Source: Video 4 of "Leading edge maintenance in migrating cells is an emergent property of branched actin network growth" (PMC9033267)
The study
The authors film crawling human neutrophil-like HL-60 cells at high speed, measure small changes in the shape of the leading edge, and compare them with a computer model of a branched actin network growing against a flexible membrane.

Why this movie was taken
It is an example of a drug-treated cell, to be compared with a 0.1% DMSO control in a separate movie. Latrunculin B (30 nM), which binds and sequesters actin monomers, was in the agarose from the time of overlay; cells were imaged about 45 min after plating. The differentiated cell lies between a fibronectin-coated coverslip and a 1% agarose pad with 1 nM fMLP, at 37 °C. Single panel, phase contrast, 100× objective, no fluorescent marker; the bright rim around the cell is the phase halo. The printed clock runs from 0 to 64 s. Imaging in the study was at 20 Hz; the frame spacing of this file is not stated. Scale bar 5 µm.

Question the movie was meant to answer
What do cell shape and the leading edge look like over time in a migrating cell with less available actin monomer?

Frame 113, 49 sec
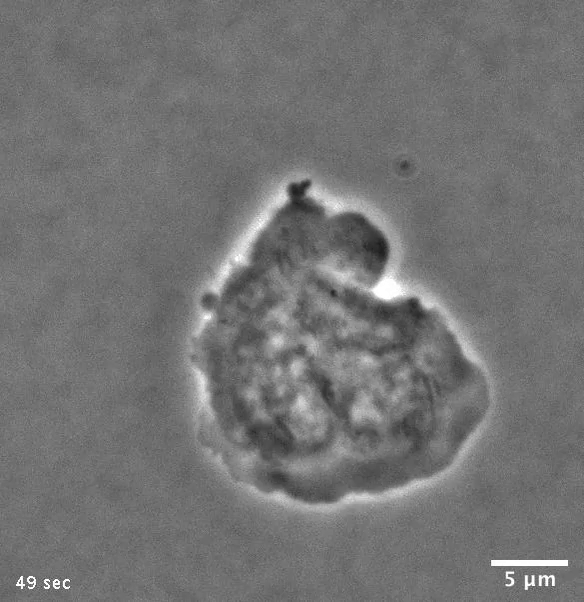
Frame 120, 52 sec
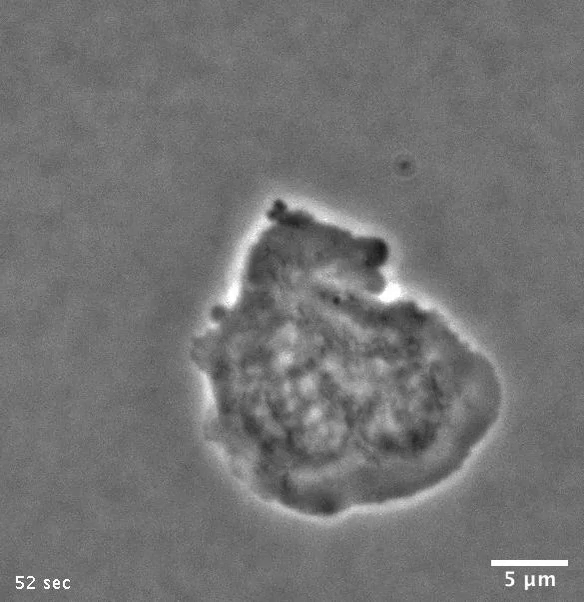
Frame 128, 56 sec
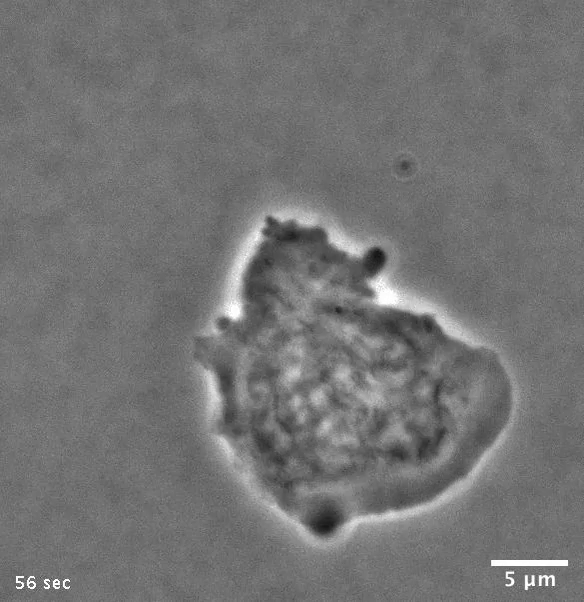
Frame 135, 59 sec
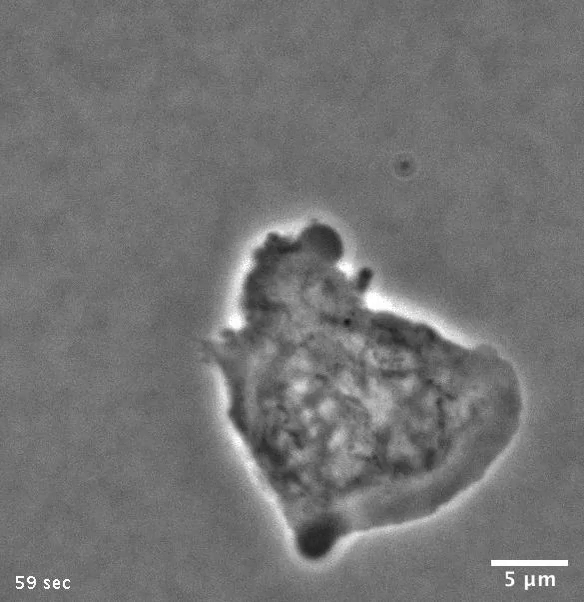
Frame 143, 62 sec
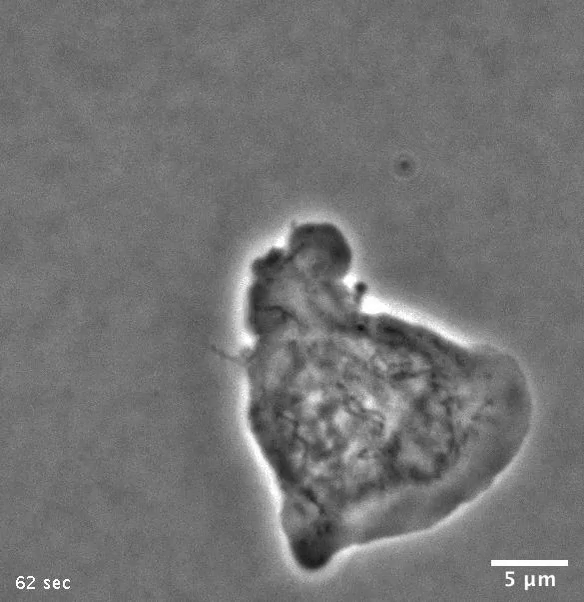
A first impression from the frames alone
The swelling collapses one-sidedly within seconds into a necked dark bead that shrinks away. Seen: between 49 and 52 s the dome's rear surface flattens while its outer end barely moves, leaving a dark knob. The knob becomes a bead on a neck (55-57 s), then a short rod (59 s), and is almost gone at 64 s. Notes cite typical bleb retraction as taking 1-2 min, with a cortex reassembling around the surface. Inference: the membrane may be peeled or pulled flat as the tail moves, trapping a cortex-poor remnant that drains through its neck. This would be a faster, tension-driven way to remove a bleb. Alternatively, the remnant may rotate out of focus or be shed.

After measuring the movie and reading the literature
A tail bulge deflates, leaving a shrinking bead
In the one event seen, in one crawling neutrophil-like cell given a low dose of an actin drug, a bulge on the tail caved in on its rear side within about seven seconds while its dark outer end, which continued a dark spot seen before the bulge grew, became a bead on a neck and then shrank from view in about eight more seconds.

The decisive tests of mechanism (actin and membrane markers, depth, bleaching of the bead) cannot be run on this movie. What follows rests on one event in one cell.

The observation is real. In this Latrunculin B-treated cell a bulge grows from the right side of the tail between about 40 and 48 s and then caves in from its rear side. The rear surface falls from 3.45 to 0.76 µm above the dome base between 48 and 55 s, while the outer end stays near 2.9 µm until 53.6 s. Against a granule inside the cell, the outer end simply travels with the body, and the rear surface sinks about 2.5 µm further. The outer end becomes a bead on a neck, then a stalked dot, and shrinks from 281 to 16 dark pixels between 56.8 and 63.4 s. The file holds 60 distinct images about 1.09 s apart, enough for this event.

The interpretation is only partly supported. The bead was called a cortex-poor remnant trapped by the collapse. A dark lobe can be followed from about 26 s, before the bulge existed, out along the dome and into the bead. So the collapse seems to expose it more than create it. But the lobe also darkened during the collapse, and convex edges look dark elsewhere in this cell, so this may be an optical edge and not one body of material. Return of the bead toward the cell fits its falling distance to the granule and its stalk. Free shedding is unlikely. Tilt or focus is not excluded: dust stayed constant, yet the flank and granule sharpened just as the bead faded.

The speed is less unusual than claimed. The 1-2 min figure comes from a modelling paper. T cells with less Arp3 retract 3 µm blebs in about 32 s. Here it took about 15-16 s, in one bleb, which does not establish a separate fast mode. The straight contour fits tension, and equally uneven cortex contraction.

It repeats in 0 of 2 other whole-cell movies. The DMSO cell shows no tail bleb in 37 s, so it offers no comparison. Of at least four CK-666 side blebs, about two could be followed to their end, without a necked bead. A second tail bleb in the same cell is still sinking when the file ends. A left-flank bead persists for about 16 s.

The source paper mentions enhanced blebbing under this drug; I found nothing on retraction, and its plots concern the front. I judge this one new example of known bleb retraction, with an uneven two-step shape.

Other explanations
(1) Tension-driven flattening that traps a cortex-poor remnant (first reader). FOR: the rear face becomes almost a straight chord between tail tip and knob; the knob darkens as this happens. AGAINST: a dark lobe is there before the bulge; a new bleb swells beside it at 58-61 s, a weak argument against high tension. Cortex content was not measured. About 15%.
(2) Bead shed, tilted or lost from focus. FOR: it fades as well as shrinks (minimum grey 28 to 57); flank and granule sharpen at the same time, so the cell moved relative to focus. AGAINST: the dust image is unchanged; the dot stays on a stalk and moves toward the cell, which speaks against free shedding. Tilt cannot be excluded. About 20%.
(3) Generic edge remnant, like the beads on the left flank and tail tip. FOR: same look. AGAINST: the left-flank bead lasts from about 40 to at least 56 s, mostly 55-120 px after 43 s, slowly declining, while the tail bead is nearly gone in 8 s. n is 1 against 1. About 5%.
(4) Repeated frames or drift as the cause: excluded.

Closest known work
Nearest: PMC7028084 (opened): Arp3-knockdown T cells; bleb expansion about 19 s, retraction about 32 s, blebs about 3 µm. Same: leukocyte with weakened actin, similar size, retraction in tens of seconds. Differs: leading-edge blebs, no necked bead in the passages read. It removes most of the force of the "1-2 min" comparison. What is left as new: only the two-step shape, in one event.
PMC4632591 (opened): bleb retraction model, gives the 1-2 min figure; argues cortex retraction must work with membrane shrinkage. Same: how a necked bleb loses membrane. Differs: model of a reformed cortex, no one-sided collapse in the passages read.
PMC2808253 (opened): nocodazole-treated T cells lose a stable uropod and bleb; F-actin gathers in what are likely retracting blebs. Differs: drug, no bead.
PMC7817837 (opened): calcium and cytoplasm fluidity in expanding and retracting blebs; no bead in the passages read.
PMC3989058 (opened): review of the standard cycle; cites Norman 2010 on blebbing and membrane area, not opened.
PMC3808352 (not opened, abstract only): filamin-A needed for neutrophil uropod retraction.

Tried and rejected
Dust tracking in checks used a box that missed the speck; redone in a check. Ray radii near 4.9 µm are noise crossings and were discarded. Left-flank bead areas before about 43 s are mixed with the cell edge and not used. The 1-2 min norm was dropped after the 32 s leukocyte value. The idea that the bead is wholly a new product of the collapse is disfavoured by a check, not ruled out. A repeat in the DMSO and CK-666 movies was looked for and not found. My first draft said defocus was excluded; that was too strong, given the sharpening in checks.

